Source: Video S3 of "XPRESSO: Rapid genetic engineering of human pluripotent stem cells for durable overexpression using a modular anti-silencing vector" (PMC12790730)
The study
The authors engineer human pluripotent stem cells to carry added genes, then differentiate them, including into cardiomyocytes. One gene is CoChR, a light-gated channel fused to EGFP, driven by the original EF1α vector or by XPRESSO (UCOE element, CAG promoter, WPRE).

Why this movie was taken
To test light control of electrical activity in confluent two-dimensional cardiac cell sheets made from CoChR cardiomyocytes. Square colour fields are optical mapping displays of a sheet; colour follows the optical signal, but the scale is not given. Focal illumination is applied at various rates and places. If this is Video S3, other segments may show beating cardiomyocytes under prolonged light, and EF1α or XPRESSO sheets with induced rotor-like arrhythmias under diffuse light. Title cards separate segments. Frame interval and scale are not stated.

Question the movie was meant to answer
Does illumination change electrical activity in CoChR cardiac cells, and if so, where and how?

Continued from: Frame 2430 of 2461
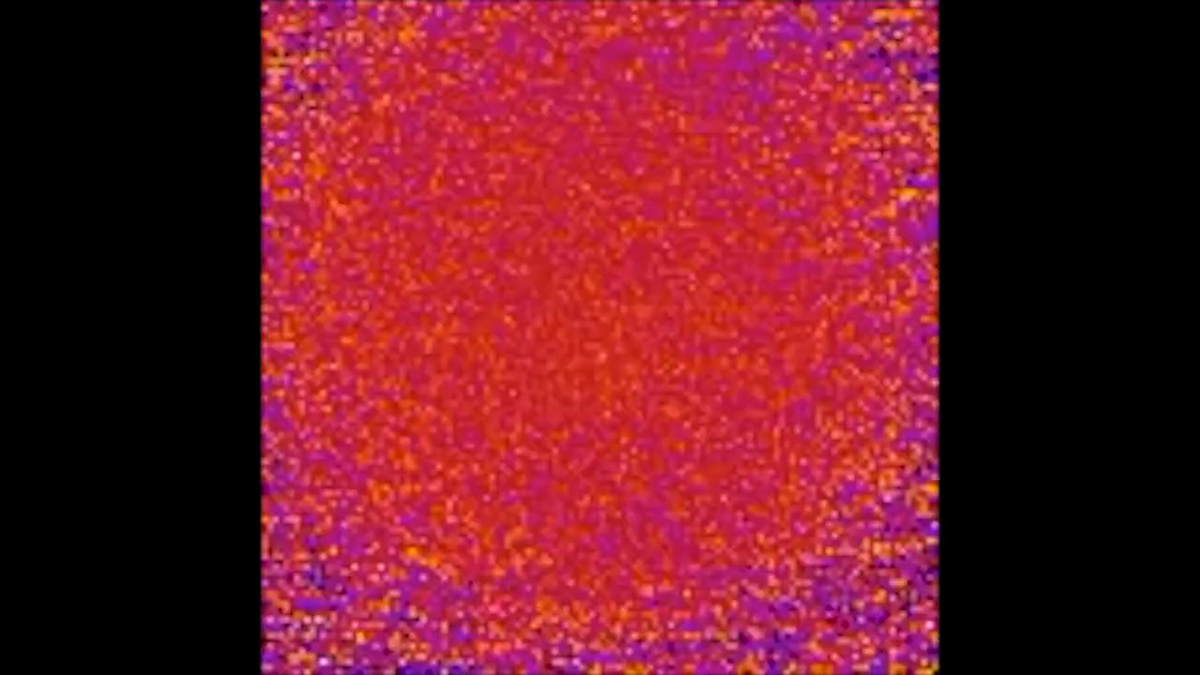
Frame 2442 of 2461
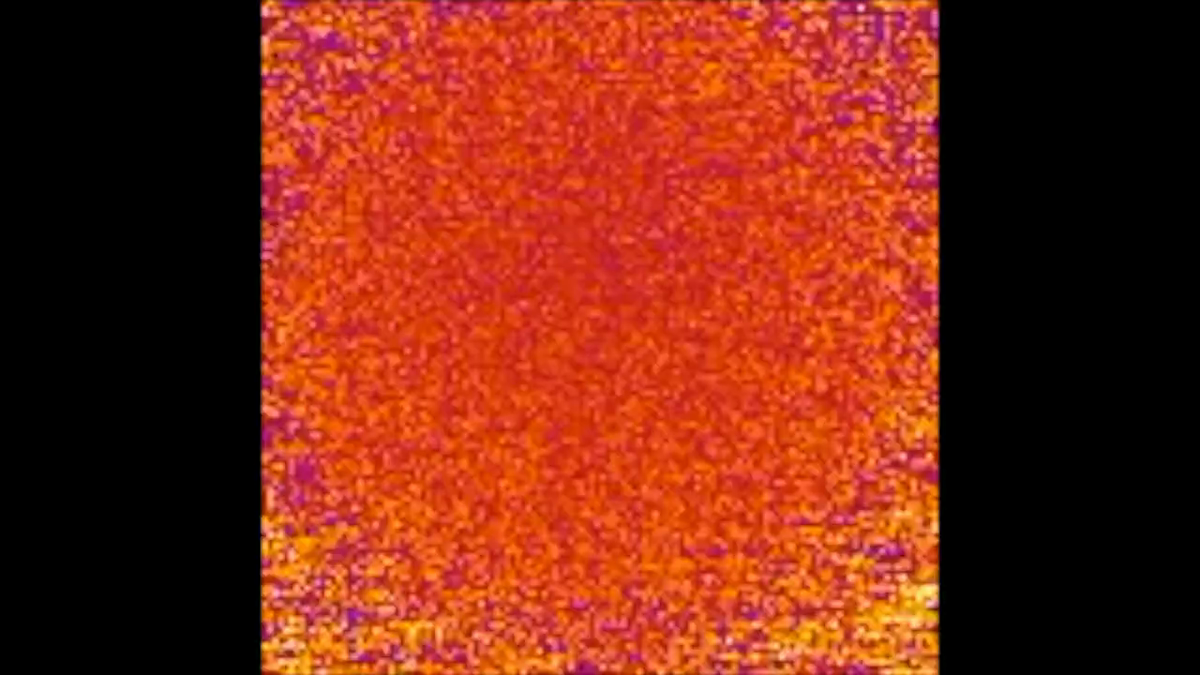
The sheet is resting between light pulses: no lit spot is visible, and no depolarised patch or front appears in the cells that fired the last beat. With CoChR probably closed, potassium currents should be holding the cells near rest while sodium and calcium channels recover. If flashes still come about 30 frames apart, the next is due shortly, so the sheet has stayed quiet through most of the cycle without a visible extra beat or re-entry. That is what beats set by light, rather than by a spontaneous focus, should look like.

The signal rises modestly through the middle, while the corners first fall and then rise strongly, most of all the lower ones. A trace of late repolarisation could contribute in the middle, but the largest change lies in the noisiest tissue and nothing spreads inward, so the shared baseline fluctuation explains it better than firing or hyperpolarisation at the rim.

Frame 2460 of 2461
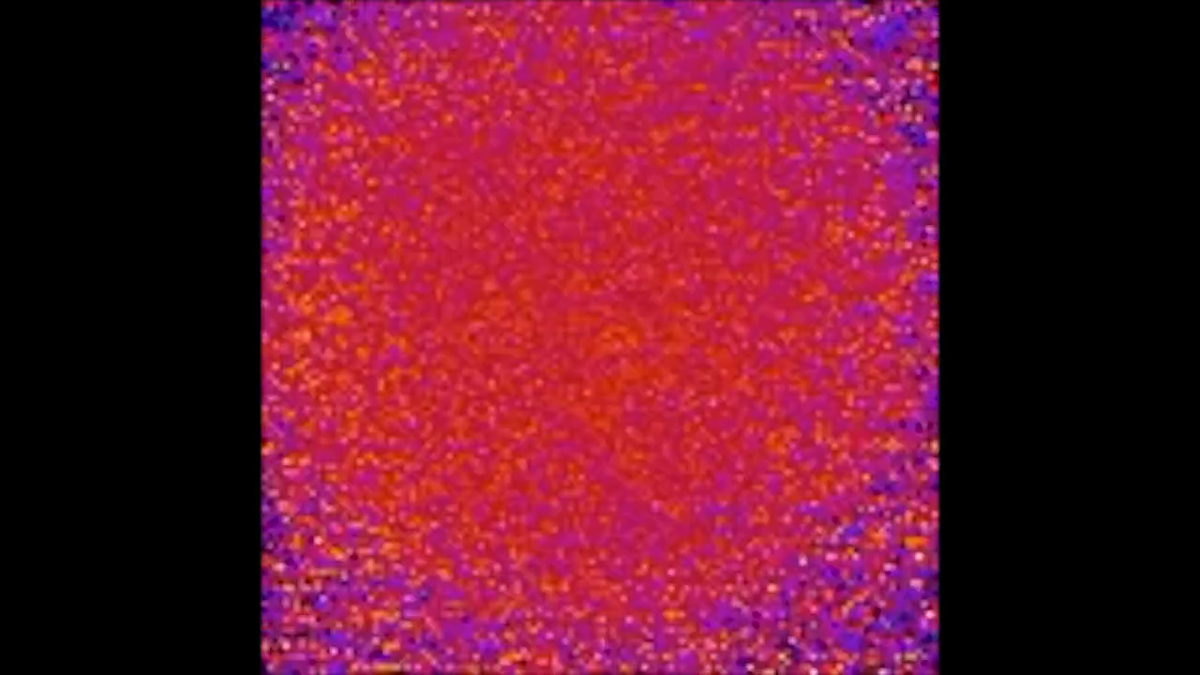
The sheet captures the central flash again, so all five flashes at this site, about 30 frames apart, have each been followed by one action potential. While the light is on, the unlit tissue is only brightened unevenly by stray light. Once the disc disappears, depolarisation already fills a broad ring far beyond the lit patch. This supports rapid relay from the CoChR-driven cells, probably through gap junctions and the neighbours' own sodium and calcium channels, although the moving front itself is not seen.

Repolarisation is slower. It begins in the centre and widens while the lower ring stays most depolarised, as in the two previous beats; regional differences in action potential duration and in dye signal could both contribute. The sheet then settles to a nearly even signal within about half the cycle, without re-entry; its slightly lower level, strongest in the corners, is probably baseline with perhaps a trace of late repolarisation.

Across the movie, wave origin moves from right to left to centre as the announced light site moves, with flash-by-flash following visible on the right and at the centre. Without a CoChR-negative sheet, light heating is not formally excluded.

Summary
The sheet behaves as an excitable network. CoChR current in a lit patch probably brings its cells to threshold, and gap junctions then relay the action potential into unlit cells, whose sodium and calcium channels regenerate it. At "0.5 Hz", five flashes near the right, 60 frames apart (about 1641 to 1881), are each followed by one wave leaving the lit spot. At "1 Hz" from the left, six waves about 30 frames apart (about 2046 to 2196) start at one stable spot; the youngest, at about 2196, is a round patch nearly as wide as the stimulus disc. In the central segment, five flashes 30 frames apart (about 2326 to 2446) are each followed by one beat. If the announced rates hold, 30 frames is one second and depolarisation lasts roughly 0.3–0.5 seconds; similar human stem cell-derived sheets had action potentials of about 0.27 seconds, measured to 80% recovery (PMC8262308). Between beats the sheet rests, with no visible re-entry or extra beat. Rim fluctuations are probably baseline.

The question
The movie answers partly, but strongly. Light evokes propagated action potentials, and their origin follows the illuminated site: right, announced left, then centre. One-for-one capture is directly visible on the right (five of five) and at the centre (five of five), where each flash is seen before its beat. On the left it is inferred, because no stimulus disc is seen, but six regular beats come from one stimulus-sized patch. Halving the announced cycle halves the beat interval. Light heating is not excluded without CoChR-negative tissue, and no unpaced map shows the sheet's own rhythm. This part of the movie does not compare vectors, and no rotor appears.

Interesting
1. The centre shows a smaller signal drop wherever the light is placed, even in cells that have just fired, and lower tissue shows a larger drop than upper-left tissue. Much of the apparent early central and late lower recovery is therefore probably signal size. Scaled to its own drop, the centre still recovers slightly ahead of the right side under right pacing, so central action potentials may be a little shorter. Low confidence. Test with normalised duration maps at full frame rate from several pacing sites, then partial block of the hERG potassium current.

2. Early right- and left-paced waves extend about equally in the measurable directions, behind smooth fronts. The cells may lack strong alignment, with coupling uniform across the sheet. Moderately sure, because the frames are too sparse for velocity. Test with fast conduction maps, connexin-43 and sarcomere staining, and sheets grown on grooved substrates.

3. The first central beat outlasts the later ones: about 30% of the tissue is still depolarised 15 frames after the first flash, against less than 10% after the rest. The cells may shorten their action potentials as pacing at 1 Hz continues. Low confidence, as a small timing offset could contribute and the pause before it is unknown. Test with measured pauses before each train and beat-by-beat durations.

4. No spontaneous beat is evident between paced ones, although such cells often fire by themselves (PMC8446431). Pacing may suppress slower automaticity, or strong inward-rectifier current may hold the cells quiet. Low confidence; an intrinsic rhythm slower than pacing would look the same. Test by stopping the light, recording for a minute, and measuring escape interval and inward-rectifier current.

